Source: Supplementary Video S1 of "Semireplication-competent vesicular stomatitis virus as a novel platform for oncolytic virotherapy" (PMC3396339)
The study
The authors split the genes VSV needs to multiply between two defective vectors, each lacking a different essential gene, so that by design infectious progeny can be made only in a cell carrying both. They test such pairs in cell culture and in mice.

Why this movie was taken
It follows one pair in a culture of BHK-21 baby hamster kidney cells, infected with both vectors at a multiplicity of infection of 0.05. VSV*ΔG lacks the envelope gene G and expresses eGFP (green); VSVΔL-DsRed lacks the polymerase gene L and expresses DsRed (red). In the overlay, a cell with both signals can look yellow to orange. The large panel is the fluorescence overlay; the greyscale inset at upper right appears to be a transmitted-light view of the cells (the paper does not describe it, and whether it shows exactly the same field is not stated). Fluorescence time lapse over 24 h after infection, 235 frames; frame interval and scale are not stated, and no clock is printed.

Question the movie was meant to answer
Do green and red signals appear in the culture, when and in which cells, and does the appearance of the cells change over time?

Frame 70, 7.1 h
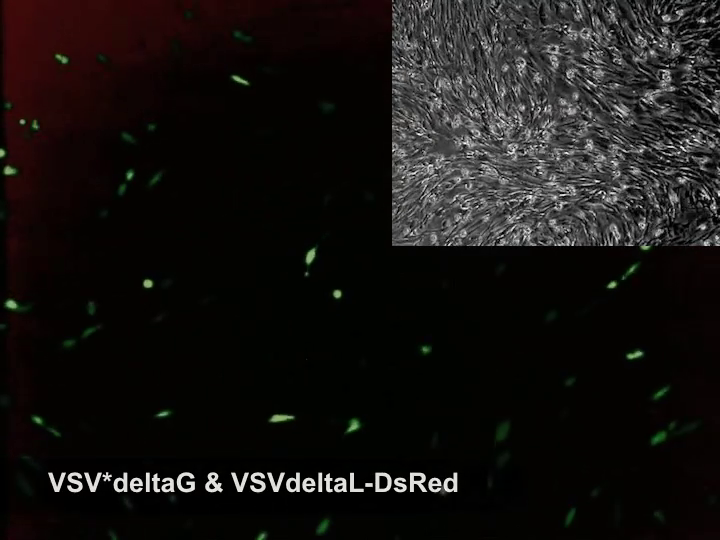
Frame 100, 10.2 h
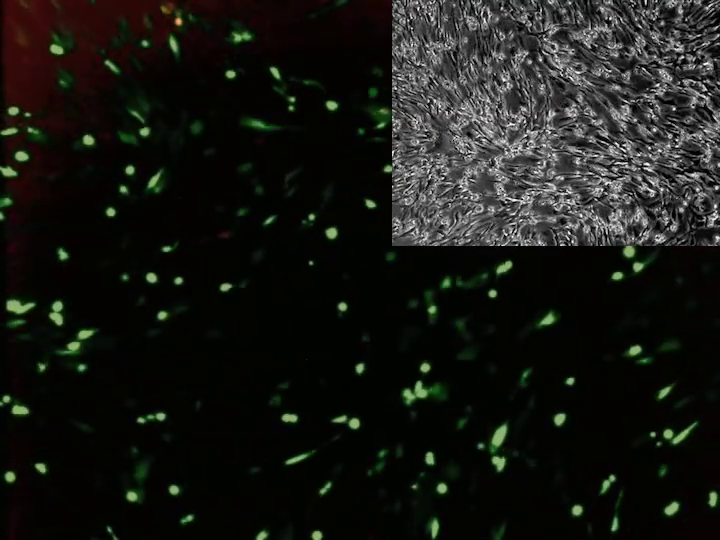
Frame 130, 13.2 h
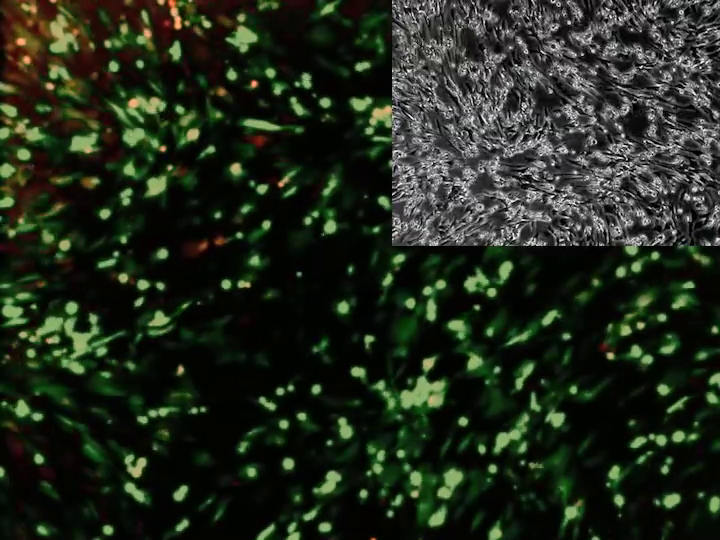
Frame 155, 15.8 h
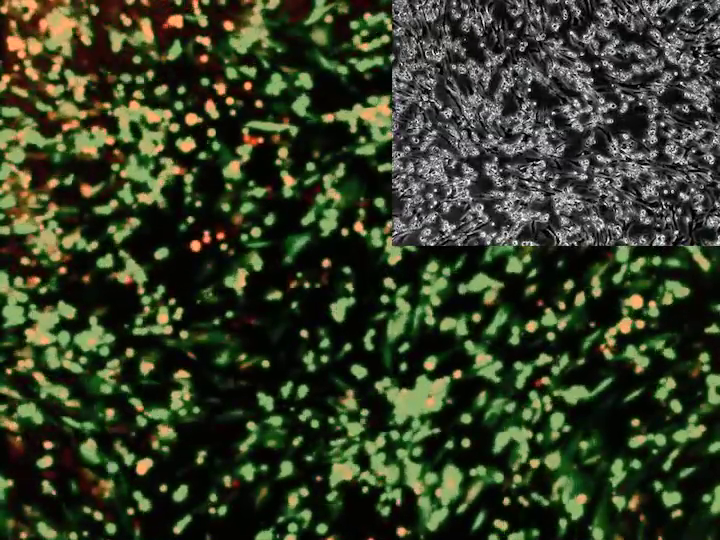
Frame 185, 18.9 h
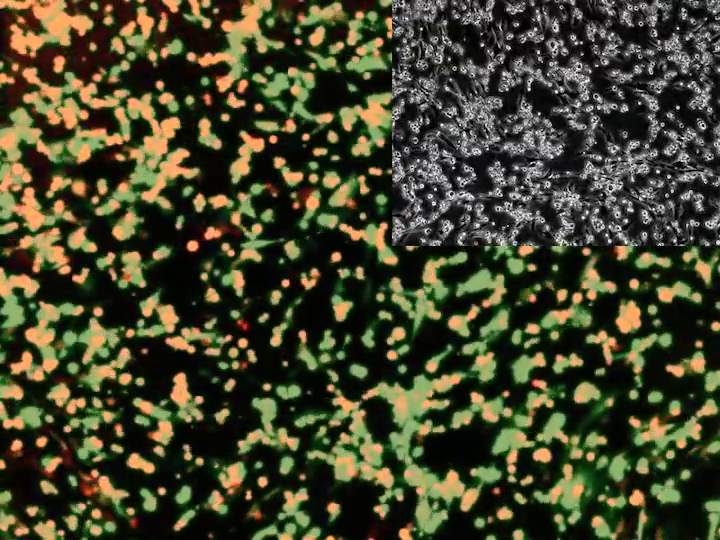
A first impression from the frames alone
The earliest foci grow as if virus is spreading, yet stay almost free of visible DsRed for many hours. Seen: both clusters build up around early eGFP-positive cells (about 7-10 h) and become dense by 11.6-13.2 h with almost no DsRed. They are still largely eGFP-only near 18.5 h, when newer areas are mostly mixed, and an eGFP-only remnant persists in the left cluster at 24 h. Known: VSV*ΔG alone should make no infectious progeny, and the companion film of it alone reportedly shows no foci. A growing focus should therefore contain G, and so a ΔL genome, somewhere. Inference: a co-infected founder may release mostly VSV*ΔG particles, because that genome starts with its own L. Those hosts would then resist later VSVΔL-DsRed entry, so the oldest foci become eGFP-only shells around a few G donors. Alternatives are ΔL genomes making G with too little DsRed to see, or repeated seeding by virus carried in the medium.

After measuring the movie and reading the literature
Cells that turn green early rarely turn red
In one film of a culture infected with two mutually dependent defective viruses, 8 of 12 followed cells that lit up early with the first (green) virus stayed below the cut for the second (red) virus, whereas 30 of 32 later-lit cells passed it; why is untested.

Limits first. The claim that survives is about cells outside the upper-left part of one film. It is not shown in the upper left (3 of 4 early v 17 of 19 late cells red, p=0.45), cannot be tested in the two named foci (one surviving early core in each), and by pixels the central-lower focus shows the opposite trend. Only 12 of 30 clean early tracks last past 22 h. The other movie has no DsRed vector.

Two defective VSV vectors can spread only through cells holding both. The first reader saw green foci growing as if virus were spreading, without red. The growth is real, and the green vector alone makes no foci. But at 13.2 h nearly the whole field outside the upper left is red-free, as the paper reports and Fig. 2a shows. The left focus then reddens like the rest. Only the central-lower focus lags, at the 3rd percentile of windows at 24 h, and its tighter core is unremarkable.

What remains is an age rule. Of followed cells green before 10.3 h, 4 of 12 ended red; of those green after 12.8 h, 30 of 32. Counting all tracks that last to 17.4 h gives 8 of 22 v 54 of 65; low-jump tracks give 2 of 8 v 10 of 11. A count without tracking gives 4 of 21 early cores mostly red against 52 of 88, 103 of 149 and 107 of 144 later ones, a smaller contrast. At equal age the early cells are also behind: 0 of 29 v 45 of 62 four hours after onset. So one fixed reporter delay cannot explain it. Some early cells do redden late, and two counted as green have red patches alongside.

Inferred, not seen: first-round cells mostly carry VSV*ΔG alone, and by the time ΔL particles are common they exclude a second virus, have shut down or are dead. The film cannot separate these. Late cells may also redden faster simply because they receive more ΔL genomes.

The reader's idea that founders release mostly VSV*ΔG meets a bulk qPCR value of 99.55 +/- 14.03% ΔL. An extra effect of dense early foci appears in all tracks but not in the few clean ones, so it is left open rather than claimed.

VSV superinfection exclusion is in print and modelled for spread on BHK-21 cells (PMC4984635). What is left as new is the per-cell age dependence for this pair: a modest case of a known kind. Viability, G and genome probes in early green-only cells would decide the cause.

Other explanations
(1) Fixed reporter delay alone, about 5%. For: field-wide red-free period. Against: at 4 h after onset 0/29 early v 45/62 late cells are red, so the delay is not fixed. A dose-dependent delay, with late cells receiving many more ΔL genomes, remains possible and is part of the best explanation for late cells.
(2) Early cells already dead by the time ΔL is common: compatible; many are round from about 10 h. Not separable from exclusion here.
(3) Founders emit mostly ΔG, leaving green shells, about 10%. For: central-lower is low in red (percentile 3 at 24 h), and all-track density effect p 0.003-0.01. Against: qPCR; left focus as red as field; tight central-lower core percentile 26; no effect in clean tracks. Small clean numbers leave it open.
(4) Uneven red illumination or detection, about 10%. For: the age rule is weak or absent in the brightest-red corner, where dim red would be easier to detect. Against: steady background, cuts 20-80, detrending and shift null.
(5) Overlap and track-identity errors: cells pile up. Against: low-jump tracks and tracking-free cores agree. Red neighbours may over-count red in either cohort.
(6) ΔL present with DsRed too dim to see; (7) seeding from the medium: not testable.

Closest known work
PMC4984635 (passages opened), nearest: VSV on BHK-21 spreading from cells co-infected with defective particles; its model limits entry to a superinfection window (0.5-4 h) citing Whitaker-Dowling 1983. Same virus, cells and principle; differs in using standard virus with unlabelled DIPs, without scoring second colour against first-colour age in the passages read.
PMC5600374 (opened): RFP virus plus ΔG GFP-DIP, single- and double-colour patches depending on input; there RFP virus can spread alone.
PMC9910727 (passages opened): influenza exclusion gives single-colour patches where separate regions meet, not within a co-infected focus.
PMC9910647: seen only in search.
PMC3396339 (source, opened): delay and ΔL dominance.
Left as new: only the per-cell age dependence in one film of an obligately complementing pair.

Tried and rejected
Left focus as specially red-poor: rejected. Fixed DsRed delay alone: against it, 0/29 v 45/62 at equal age. Rising red gain: rejected where background was measurable, upper-left and lower centre. Focus effect at fixed onset: not claimed; p 0.003-0.01 in all tracks, absent in clean ones. Block green onset v red onset is positive (rho 0.08-0.44), so early-green places do not redden later; they end less red. Age rule in the upper left (3/4 v 17/19, p=0.45) and within either focus (one early core each): not shown, so the claim excludes them.

